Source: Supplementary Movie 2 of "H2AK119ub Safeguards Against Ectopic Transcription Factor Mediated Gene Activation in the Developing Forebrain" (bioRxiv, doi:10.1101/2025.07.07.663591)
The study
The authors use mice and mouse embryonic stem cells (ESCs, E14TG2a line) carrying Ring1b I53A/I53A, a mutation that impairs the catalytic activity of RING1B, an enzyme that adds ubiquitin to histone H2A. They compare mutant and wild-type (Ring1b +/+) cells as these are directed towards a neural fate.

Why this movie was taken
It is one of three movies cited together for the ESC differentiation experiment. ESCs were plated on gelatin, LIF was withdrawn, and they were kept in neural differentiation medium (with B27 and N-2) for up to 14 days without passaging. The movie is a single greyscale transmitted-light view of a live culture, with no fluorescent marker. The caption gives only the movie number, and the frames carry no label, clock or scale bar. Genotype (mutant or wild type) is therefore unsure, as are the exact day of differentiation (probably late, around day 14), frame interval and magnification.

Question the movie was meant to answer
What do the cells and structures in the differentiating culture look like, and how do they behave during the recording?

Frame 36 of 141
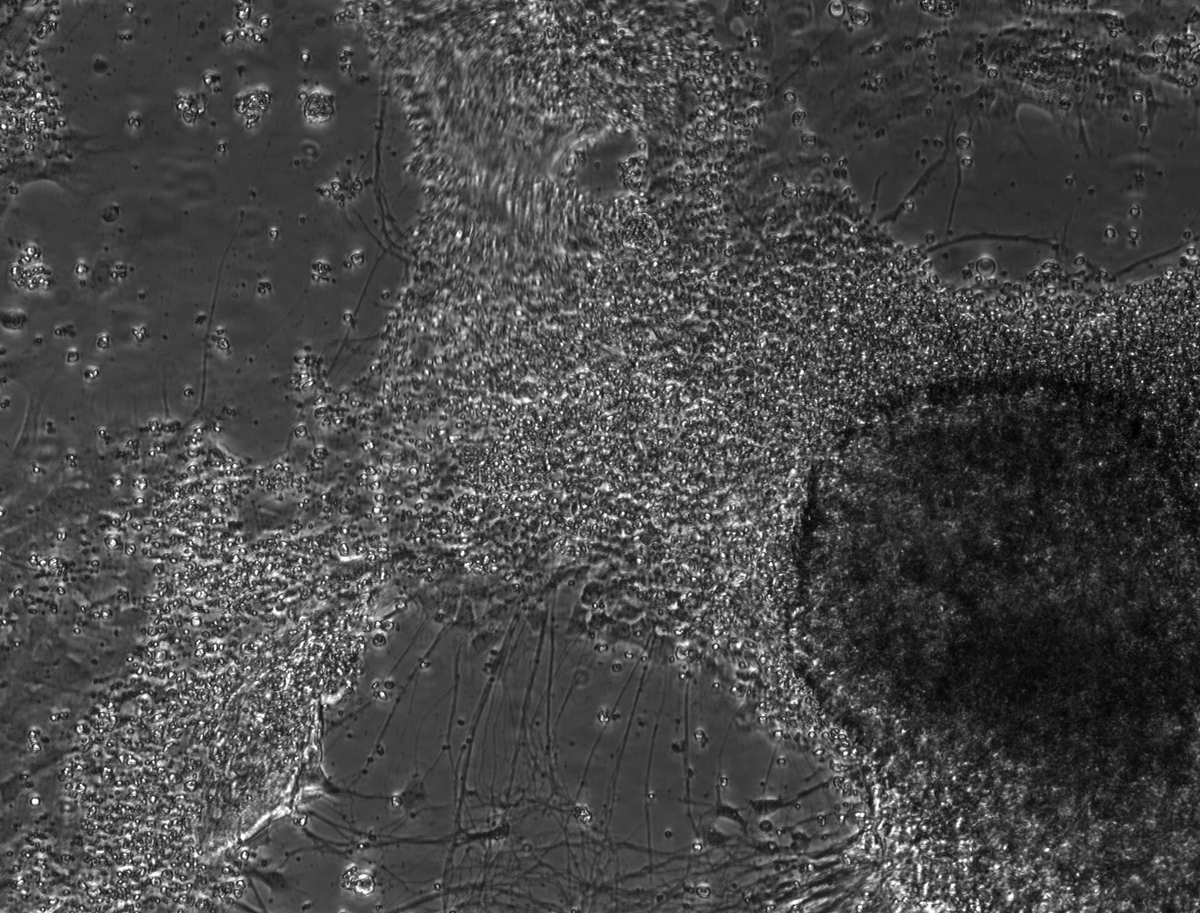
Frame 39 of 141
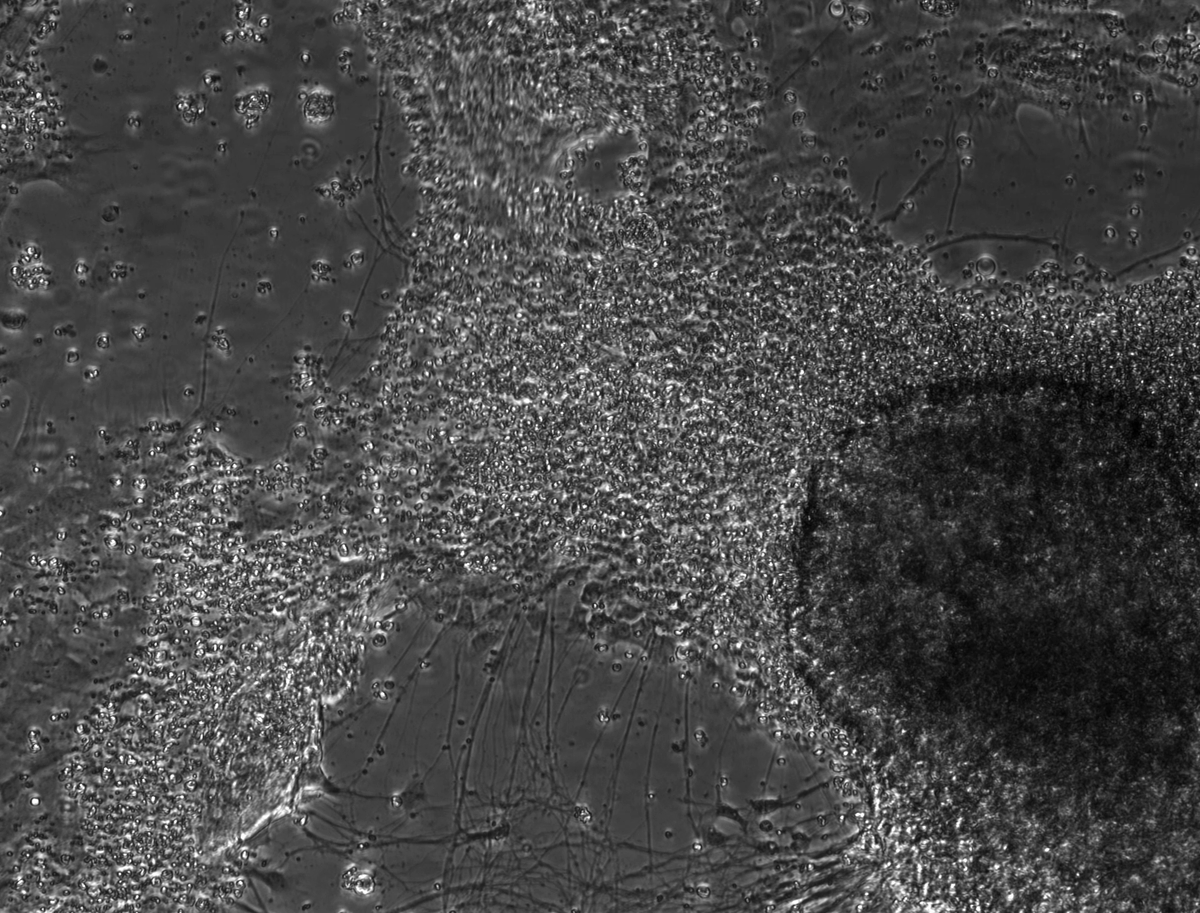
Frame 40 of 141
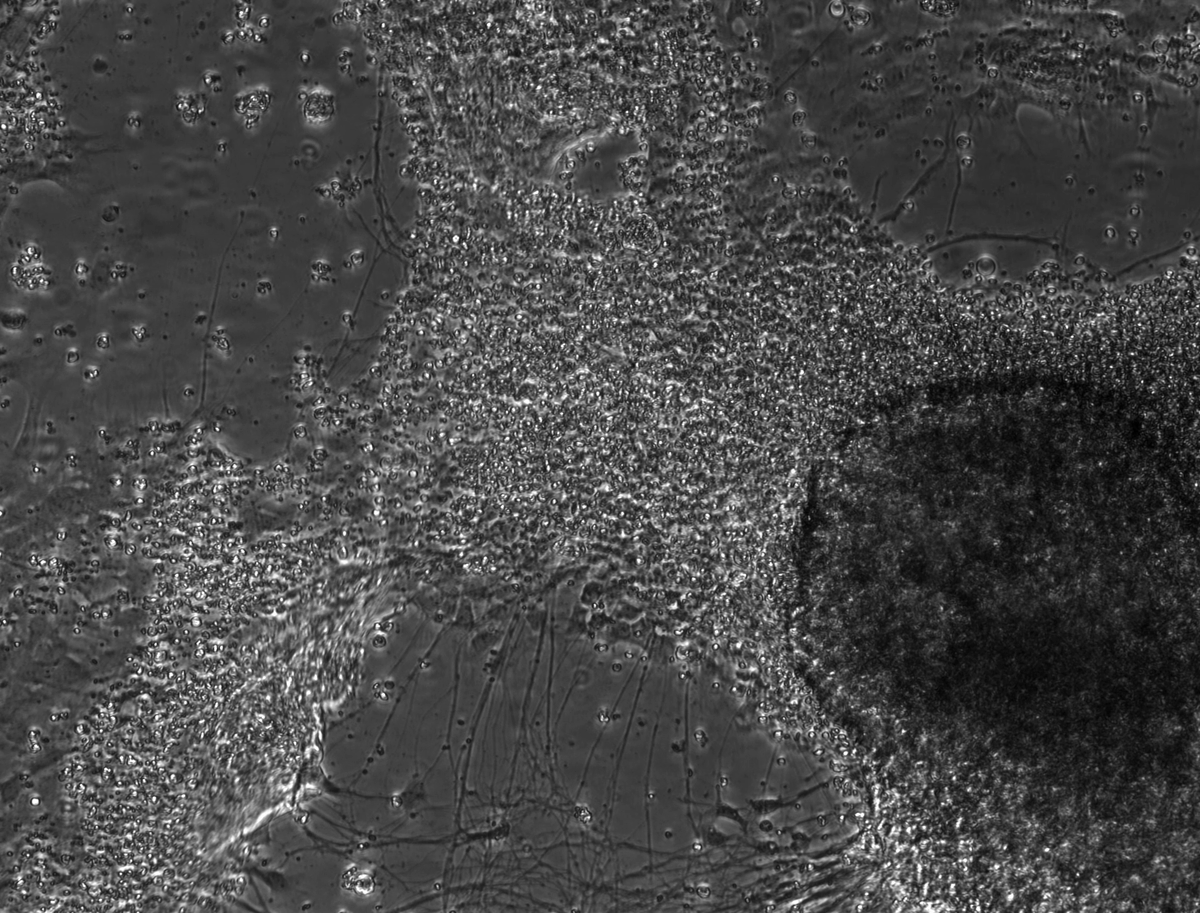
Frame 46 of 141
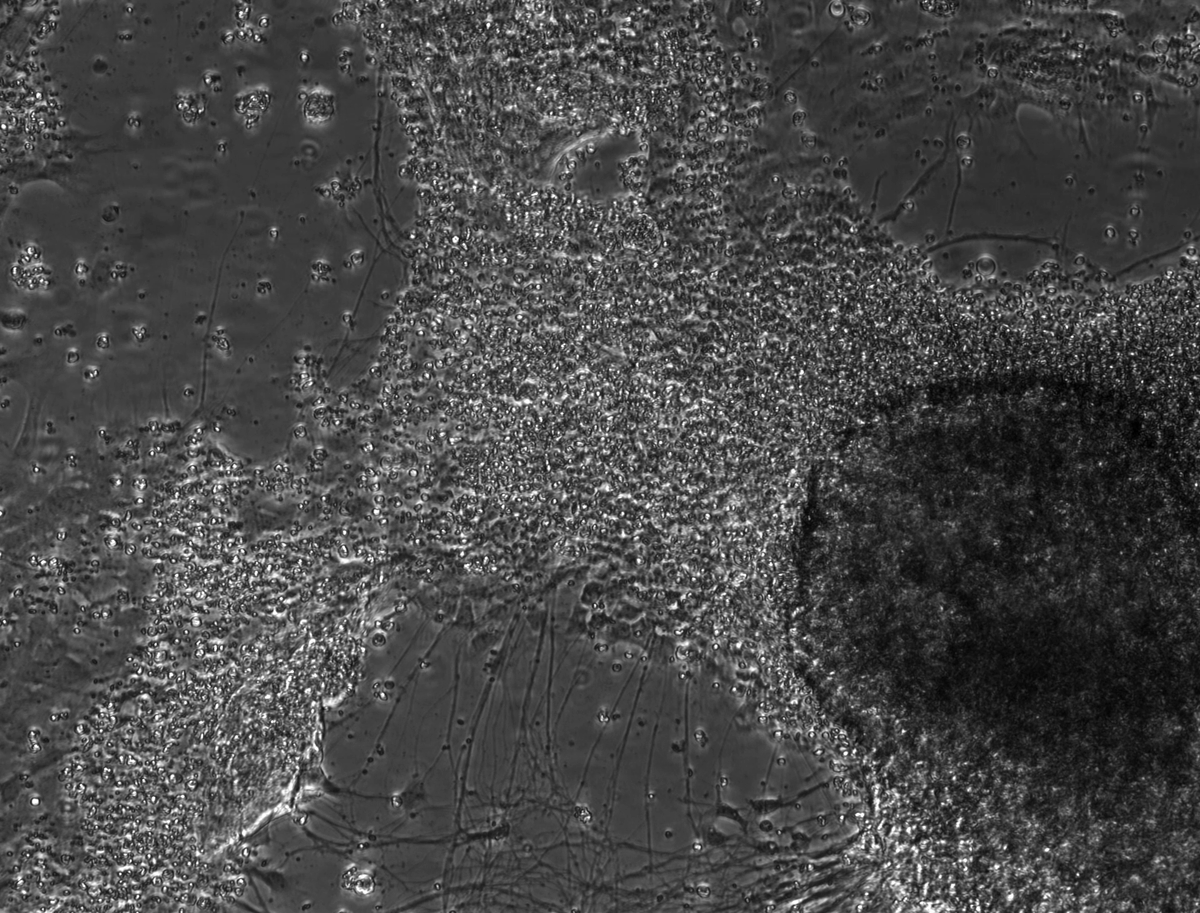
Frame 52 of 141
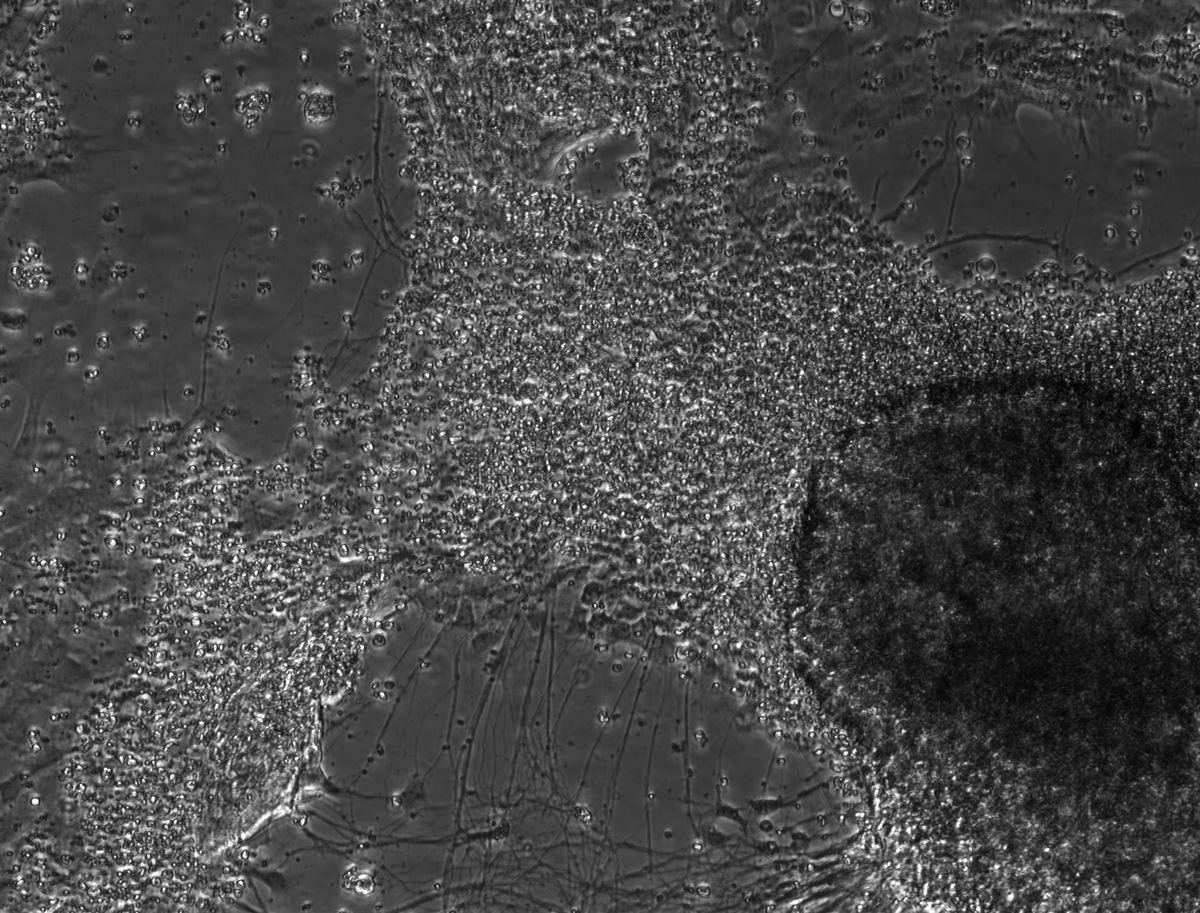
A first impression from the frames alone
Two separated contractile patches fire in fixed order with a repeatable lag. Seen: first-patch onsets at frames 36, 78 and about 120–121 are each followed about three to four frames later by shortening of the lower arm (39–40, 81–82, 124–125). The order never reverses. The first patch is already relaxing when the lower arm pulls, and does not re-fire afterwards. Inference: independent pacemakers would probably drift in phase, so conduction or a shared source is favoured. A lag about as long as the first patch's whole twitch suggests slow conduction, a detour, or a slow trigger such as stretch. Only three pairs exist.

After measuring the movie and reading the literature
Two beating patches fire one after the other
In one film of a mouse stem-cell culture meant to become nerve tissue, two separate contracting patches twitched in the same order on all three beats recorded, the second about four frames (a tenth of a cycle) after the first, with little visible contraction between them; why they keep step was not tested.

What decides the cause is missing: no voltage, calcium, pacing, gap-junction block or cut, no frame rate or scale, and only three beats in one field. What follows is firm on timing and tentative on mechanism.

Seen. Two separate patches shorten: one at the top of the field by about 10%, and the lower arm beside the neurite-spanned gap by about 5%. In 3 of 3 beats the upper fires first and the lower follows about four frames later, roughly a tenth of the cycle and about the length of the upper twitch. Strain onset gives lags of 4.07, 4.03 and 4.03 frames. An independent tracking measure gives 4.04-4.13, or 4.13-4.34 at half-height, with a slight fall over the three beats. The upper patch does not twitch again. The film is not looped, and repeated frames lie outside the beats. Onset is nearly simultaneous inside each patch, so the delay sits between them. Tissue between them mostly moves passively; one small spot shortens by 0.6-1.7%, but after the lower patch fires, which does not fit a simple wave passing through it.

Inferred. Coupling is the best reading, about 65%, as relay through the bridge or a common source with unequal paths. Two independent pacemakers with equal mean period would keep the lag within 0.1 frame in only about 1% of simulated runs at 1% jitter, but in 28% if each were steady to 0.2%. Independence is therefore unlikely, not excluded. Stretch as the trigger is weak: strain in the lower patch before it fires lies within its quiet-period range and is no larger than in unrelated tissue. I withdraw my earlier stronger reading.

Other movies. The long lag is absent in both. In Movie 3 four regions keep one order in 9 of 9 measured beats, but within about 0.7-1.3 frames. In Movie 1 two side foci start within 0.2 frame of the main one in 3 of 3 beats. No control movie is labelled.

Source and literature. The paper reports contractile, cardiomyocyte-like clusters in mutant cultures only and cites these movies. Figs 3, 4 and 5 and Supplementary Figs 3 and 5 show stills and expression data, with nothing on order or delay. Heart cells linked by fibroblasts are known to beat in step with a delay (PMC3123623; also). What remains new is one further case in an ectopic, neural-directed culture. Its delay looks long, but that rests on an unknown frame rate. A longer calibrated recording with calcium imaging, pacing, a gap-junction blocker and a cut would decide.

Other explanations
(a) Independent, very steady pacemakers with matched periods: about 15%. For: only three pairs; P up to 0.28 at very low jitter. Against: periods must match to about 0.1%, and P is 0.013 or less at 1% jitter or more.
(b) Stretch trigger: about 10%. Movement reaches the lower patch before it fires, but the timed test weakens it: area strain at the upper peak is 0.14, 0.13, 0.11% on 3 of 3 beats against a quiet mean of 0.057 (SD 0.029, maximum 0.148), so it lies inside the quiet range, and unrelated tissue on the left shows 0.10-0.12%. This corrects my earlier reading of 0.15-0.21%, which included drift. Stretch in the connecting tissue is larger (1-2.7%) and was not tested as a trigger.
(c) One slow wave visible all along the bridge: not supported; little shortening there and the one spot is late.
(d) Passive tug instead of a second contraction: rejected; the lower arm shortens 5% about its own centre while the upper relaxes, 3 of 3.
(e) Loop, splice or optical-flow artefact: rejected for order and lag.
Remaining causes together (d, e, other): about 10%.

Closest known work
Nearest opened: PMC3123623, cardiomyocytes joined by fibroblasts beat in step with a delay that rises with fibroblast number (0.7-11 ms). Same: two beating units, non-muscle link, delay. Differs: single cells on chip, electrical recording, far shorter delay.
PMC5081362 (opened): model of myofibroblast inserts between cardiomyocyte strands, 67-71 ms at 1.2 mm and block beyond; cites Gaudesius 2003 for relay up to 300 um in culture. Same geometry; a model with strong excitability.
PMC12909674 (opened): review of distant cardiomyocytes synchronised only through non-muscle cells (Goshima and Tonomura 1969; Rook 1992; Gaudesius 2003).
PMC8313529 (abstract only): mechanical communication between cardiac spheroids.
PMC10630410 (opened, keyword check only, no match): Rybp loss disturbs neural differentiation; no beating.
What is left as new: only that separate contractile patches in this probably RING1B-mutant neural-directed culture fired in order with a long relative lag, 3 of 3 beats in one field.

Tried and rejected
Loop or repeated beat. Passive pull as the second event. Visible slow wave across the bridge. Fourth beat from the frame-1 tail: unusable. Pre-firing stretch of the lower patch as evidence for a stretch trigger: first read as clear, withdrawn after the quiet-period and other-tissue controls (an earlier version in a check was mistimed for the lower patch). Movie 3 beat at frames 52-55: frames 52 and 54 are identical, so only its onset is used. Divergence spots near (200,170) are floating debris. Velocity not computed: no clock or scale.

